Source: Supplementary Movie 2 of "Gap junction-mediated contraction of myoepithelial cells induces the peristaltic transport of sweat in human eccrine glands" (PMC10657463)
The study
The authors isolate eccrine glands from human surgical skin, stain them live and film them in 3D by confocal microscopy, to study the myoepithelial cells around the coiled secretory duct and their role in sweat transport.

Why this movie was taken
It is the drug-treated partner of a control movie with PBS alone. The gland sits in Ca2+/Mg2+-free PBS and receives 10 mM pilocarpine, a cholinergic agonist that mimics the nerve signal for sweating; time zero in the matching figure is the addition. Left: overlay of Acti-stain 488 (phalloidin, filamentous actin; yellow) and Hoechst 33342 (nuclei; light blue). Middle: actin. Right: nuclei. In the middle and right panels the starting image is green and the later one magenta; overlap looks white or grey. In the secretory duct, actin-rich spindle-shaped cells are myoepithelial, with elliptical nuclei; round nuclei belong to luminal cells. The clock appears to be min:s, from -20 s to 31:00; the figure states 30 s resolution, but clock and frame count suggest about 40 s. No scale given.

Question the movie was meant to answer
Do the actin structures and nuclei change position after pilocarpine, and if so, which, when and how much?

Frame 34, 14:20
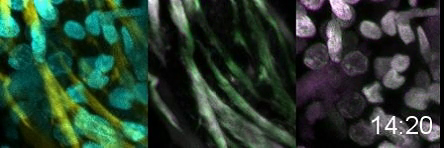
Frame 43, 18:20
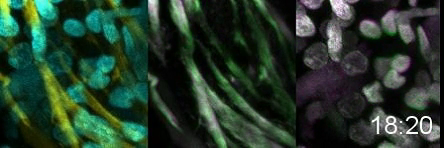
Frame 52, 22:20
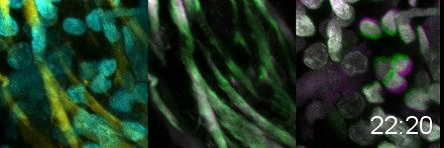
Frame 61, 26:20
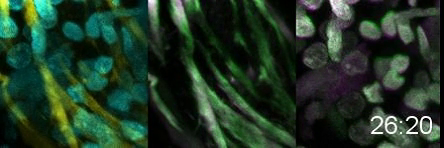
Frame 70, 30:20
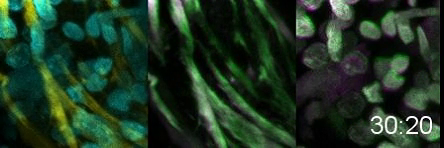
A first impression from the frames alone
Local tissue opens slowly, steps apart, then snaps shut while the thick strand stays still. Frames: from about 16:20 the oval nucleus moves outward and the cluster moves the other way. The cluster and adjoining actin spots jump between 20:20 and 21:00, the gap stays open, and most of it closes between 23:40 and 24:20. The oval nucleus turns as the gap opens and turns back as it closes. The thick-strand nucleus hardly moves. Inference: slow loading followed by abrupt release resembles local distension by fluid that then escapes, snagged tissue slipping, or local loss and return of tone. The background predicts none of these, and the event comes long after the main response.

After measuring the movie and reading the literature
Sweat gland gap widens slowly, then snaps shut
About 24 minutes after a sweat-triggering drug, in the one gland filmed here, four tracked nuclei on both sides of a dark gap, which had drifted apart past their starting distance, sprang back together by about 1.7 micrometres within 40 seconds, while the thick contractile strand beside them hardly moved; the cause was not tested.

What cannot be tested comes first. Nothing in this movie marks lumen, membrane or fluid, the z-stack is not available, and there is one closing event in one gland. The motion is seen; its cause is inferred.

After pilocarpine the tissue contracts within about five minutes and relaxes. Two groups of nuclei beside a dark gap were 1.25 um closer than at rest at 05:00, regained rest near 14:20, and kept separating to +1.87 um at 23:40. Forty seconds later the excess was 0.22 um, and spacing then stayed within about 0.2 um of its start. Four of 10 usable tracked nuclei made this jump, by 0.77-1.08 um; five moved 0.11 um or less, and an edge nucleus moved 0.31 um, within its own earlier range. The upper nuclei and the cluster moved in opposite directions, toward the gap. At 21:00 only the cluster had stepped, away from it. Actin spots next to the cluster moved with it; the thick strand did not.

The reader's timing needs correction. Nothing starts at 16:20: separation grew steadily from 05:00, although the oval nucleus alone slowed down. Positions also end slightly shifted, so only the spacing recovers. A new measurement shows that all three flanking objects measured lost outline area while loaded and regained it at release, at four thresholds, whereas the thick nucleus did not and one other nucleus changed the opposite way. Compression, bulging or tilt would all do this.

Artefact is unlikely: neighbours are fixed marks, actin agrees, and recoil continues into the next image. None of five other movies shows an opposed snap, though injected steps were found in the three tested. Because three of those five are pilocarpine glands without blocker, this is not a common response, and its drug dependence is unknown.

I favour, at about 45%, a small pocket that over-filled and emptied. The source paper shows a secretory lumen dilating above its initial volume and then shrinking, but gradually and earlier (Fig. 7). Snagged tissue slipping (30%) explains the one-sided step at 21:00 better. Out-of-plane tilt (18%) remains possible because planes were chosen from 2 um z-steps.

The paper does not report the event; Fig. 3c ends at 12'20". The nearest known kind is the zebrafish endolymphatic sac, which inflates slowly and deflates rapidly with a demonstrated leak. What is left as new is one abrupt opposed closure in a sweat gland, from a limited search. Inspecting the original stack at 20:20-25:00, then repeating with a membrane dye, an extracellular tracer and intervals of a few seconds, would decide.

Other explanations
1. Snagged tissue slipping or a tether failing during relaxation, about 30%. For: the one-sided 21:00 step with adjacent actin spots; steady creep then jumps; not repeated in other glands. Against: simultaneous opposed recoil of both flanks implies a shared load; spacing returns to rest.
2. Out-of-plane tilt or folding of a flap, about 18%. For: outlines and brightness change at release; the Methods say 2 um z-steps, stacks rotated and planes picked. Against: opposite in-plane motion of two groups while neighbours stay fixed and sharp. It could accompany either explanation above.
3. Local loss and return of myoepithelial tone, about 5%. Against: the adjacent thick strand does not shift; the closing is faster than the main contraction. Thin strands near the gap are too dim to exclude it.
4. Stage, focus, splice or display artefact, under 2%. Against: most reference nuclei fixed to about 0.1 um; actin agrees; recoil continues in the next image; no whole-field change in brightness.

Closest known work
PMC6008045 (opened at search words): nearest kind. Zebrafish endolymphatic sac inflates slowly and deflates rapidly through a relief valve, with barrier breach shown. Same: slow opening and rapid closing of an epithelial space. Differs: organ, species, recurrent cycles, proven leak.

PMC10657463 (opened, the source): Fig. 7, secretory lumen exceeds its initial volume about 9 min after pilocarpine and then shrinks. Same: over-distension after contraction, then closure. Differs: gradual, larger, earlier, other stain and medium.

PMC6028591 (opened, no match to search words): oxytocin-driven contraction of lacrimal acini; no late snap in what was seen.

PMC10656516, PMC8445475 (abstracts only): hydraulic microlumens and cavity coarsening; analogues.

Left as new: one abrupt, stepwise, opposed closure of a micrometre-scale gap late after pilocarpine in human sweat gland.

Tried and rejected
Drift, splice, repeated frames: repeats carry no motion; neighbours fixed. Separate onset at 16:20: rejected, the growth is continuous. Similar late event in movie 6 (frames 37 to 39): a nucleus brightening in place; movie 4's steps are broad drift. Cluster area of a check: rejected as evidence, since the outline merged with a dim nucleus; repeated at four thresholds. The rightlow box meets the clock text; not counted. Dense flow in dark areas: not used.

